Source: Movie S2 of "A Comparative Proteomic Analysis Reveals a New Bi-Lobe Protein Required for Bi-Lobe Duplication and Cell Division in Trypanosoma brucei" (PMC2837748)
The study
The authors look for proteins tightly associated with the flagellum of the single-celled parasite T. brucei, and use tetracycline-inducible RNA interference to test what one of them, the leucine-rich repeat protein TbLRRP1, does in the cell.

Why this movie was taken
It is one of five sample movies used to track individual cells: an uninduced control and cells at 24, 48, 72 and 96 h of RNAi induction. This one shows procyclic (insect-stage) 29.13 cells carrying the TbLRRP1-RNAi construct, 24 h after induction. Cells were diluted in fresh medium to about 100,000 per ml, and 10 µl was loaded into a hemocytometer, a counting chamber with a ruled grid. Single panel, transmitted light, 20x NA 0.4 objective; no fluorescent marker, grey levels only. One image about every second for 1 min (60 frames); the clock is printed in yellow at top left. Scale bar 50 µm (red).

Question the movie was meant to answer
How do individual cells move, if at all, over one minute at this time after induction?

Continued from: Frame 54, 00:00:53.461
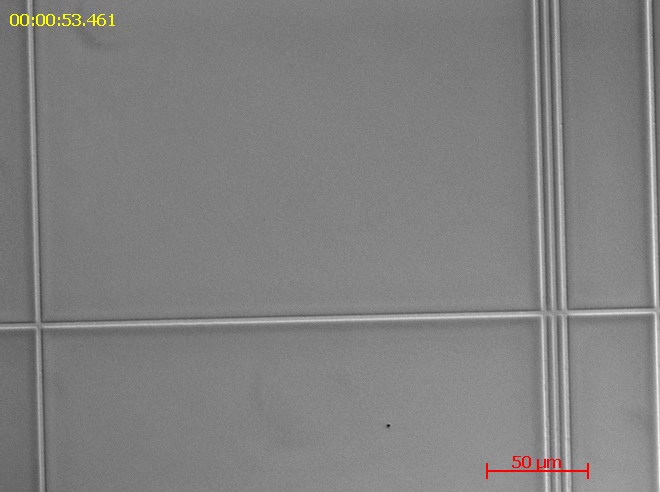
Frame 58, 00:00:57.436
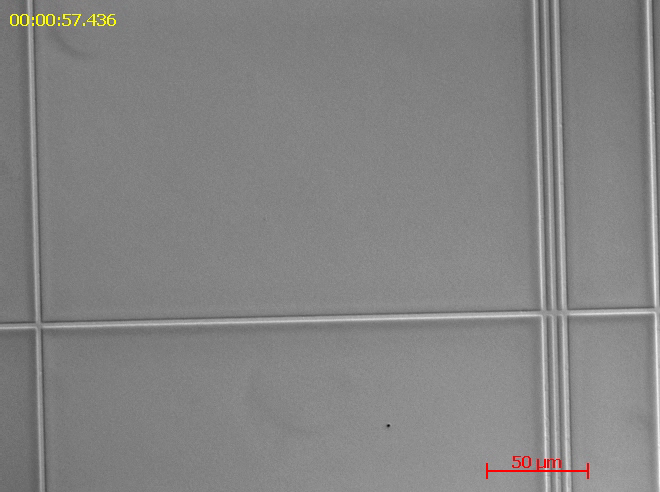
The only cell whose displacement can still be followed clearly is the blurred upper trypanosome, and it is probably still swimming: its arc shifts about 10 to 13 µm in 4 s, in small steps of a few µm along a roughly constant oblique course. The arc keeps much the same curvature, so this looks more like slow net progress than the reorientation suggested in the last note. At about 3 µm/s it advances at roughly half the usual pace of the tracked cell, but swimming partly in depth would shorten its projected path, so weaker thrust cannot be inferred.

The lower-left cell shifts by no more than about 5 µm. Its faint pattern varies in clarity and now forms a broad curve spanning roughly 40 µm, longer than a procyclic body, so its size and shape are mostly defocus. Its slow creep has largely ceased for now, and its motility stays unresolved.

With no cell in focus, this interval adds little about how TbLRRP1 RNAi affects motility.

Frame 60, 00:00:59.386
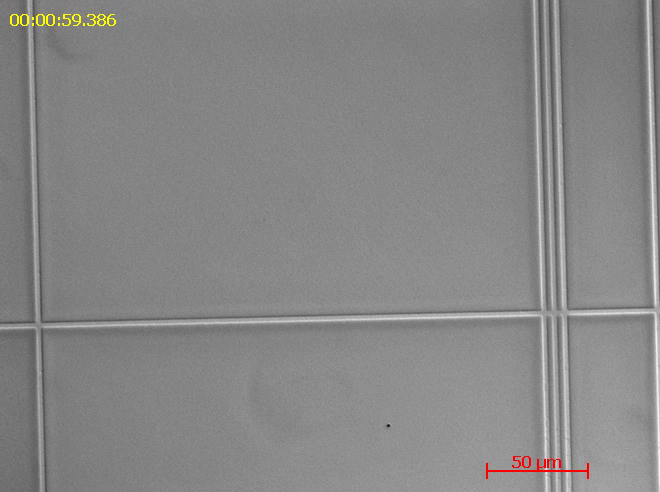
The blurred upper trypanosome is probably still moving slowly: its arc shifts only about 3 to 5 µm in 2 s, roughly along its earlier course, and steepens slightly. This fits the slow progress it has kept up at another depth, but a shift this small could partly reflect bending or a change in focus, so its thrust cannot be judged. The broad lower curve stays in place and changes only in clarity, which leaves that cell's motility unresolved.

Over the full minute, the strongest evidence remains the cell that swam thin end first for more than 50 s, usually at 5 to 7 µm/s, and recovered from a pause and turn. A flagellum that sustains such propulsion is clearly working, so 24 h of TbLRRP1 RNAi has not abolished motility in every cell. Residual protein or flagella built before induction could explain this. A subtler defect would need the control, later time points and more cells.

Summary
A procyclic trypanosome swims by bending a single flagellum attached along its body. In wild-type cells, tip-to-base waves usually pull it flagellum tip first, and reversed waves help it reorient [PMC9536576]. Here, 24 h into TbLRRP1 RNAi, one cell swims thin end first, probably its anterior, from 0 s until it leaves the view at about 52 s. It usually makes 5 to 7 µm/s, while its body bends and probably rotates. Its course shifts by less than 10° at about 10 to 14 s, and it slows to 4 µm/s between 14 and 16 s. A fast step ends at 31.4 s; then, until about 38.6 s, it slows to roughly 2 to 4 µm/s, bends sharply and realigns on a course about 65° from its earlier one, and regains its usual pace. By 42.6 s it lies about 220 µm from its start. A lower-left cell moves unevenly from about 7 s, more steadily from 17 s, and swims out by 31 s. From 31 s a blurred upper cell crosses about 100 µm at 3 to 4 µm/s. Cells move in different directions while the grid stays still, which argues against uniform flow. One very defocused lower-left cell stays for the whole minute and only creeps. No flagellar wave is resolved.

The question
The movie answers partly. At 24 h after induction, at least one cell swims directionally for most of a minute, with a pause and turn. The frames at 0, 8.2, 21.3 and 42.6 s show its long path, and those from 31.4 to 39.6 s show its slowing and recovery. The lower-left cell also travels, more slowly and unevenly (8.2 to 31.4 s). RNAi has therefore not abolished motility in these cells by this time. For comparison, an in-focus cell in the study's uninduced control movie nets about 3 µm/s over 42 s, and a cell at 72 h only about 1 µm/s as it meanders; the tracked cell here nets about 5 µm/s over 49 s. It is thus no slower than that control cell, but one cell per time point cannot give a rate. The movie cannot show whether speed or turning is subtly altered in the population, or how much TbLRRP1 remains. By 59.4 s only defocused cells remain.

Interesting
The tracked cell's slow spell and turn (31 to 39 s) may reflect a temporary switch to base-to-tip beating, because the body keeps bending while progress drops. I am confident of the slowing and turn but not of the switch. Wild-type cells also pause and tumble occasionally [PMC9536576], so this need not be an RNAi effect. Imaging at over 100 frames per second would show wave direction, and comparing controls would show whether RNAi changes turn frequency.

The lower-left cell's uneven progress (7 to 17 s) could mean intermittent thrust, an early division stage with a second flagellum, or swimming in depth. I am unsure which. Three-dimensional tracking, followed by staining for flagella, kinetoplasts and nuclei, could separate these.

The tracked cell's curvature reverses between 10 and 14 s, and its front later fades and returns (19 to 23 s). This could mean the body rotates as it swims. I am moderately confident of out-of-plane motion, less so of rotation. Fast holographic imaging could measure rotation and its handedness.

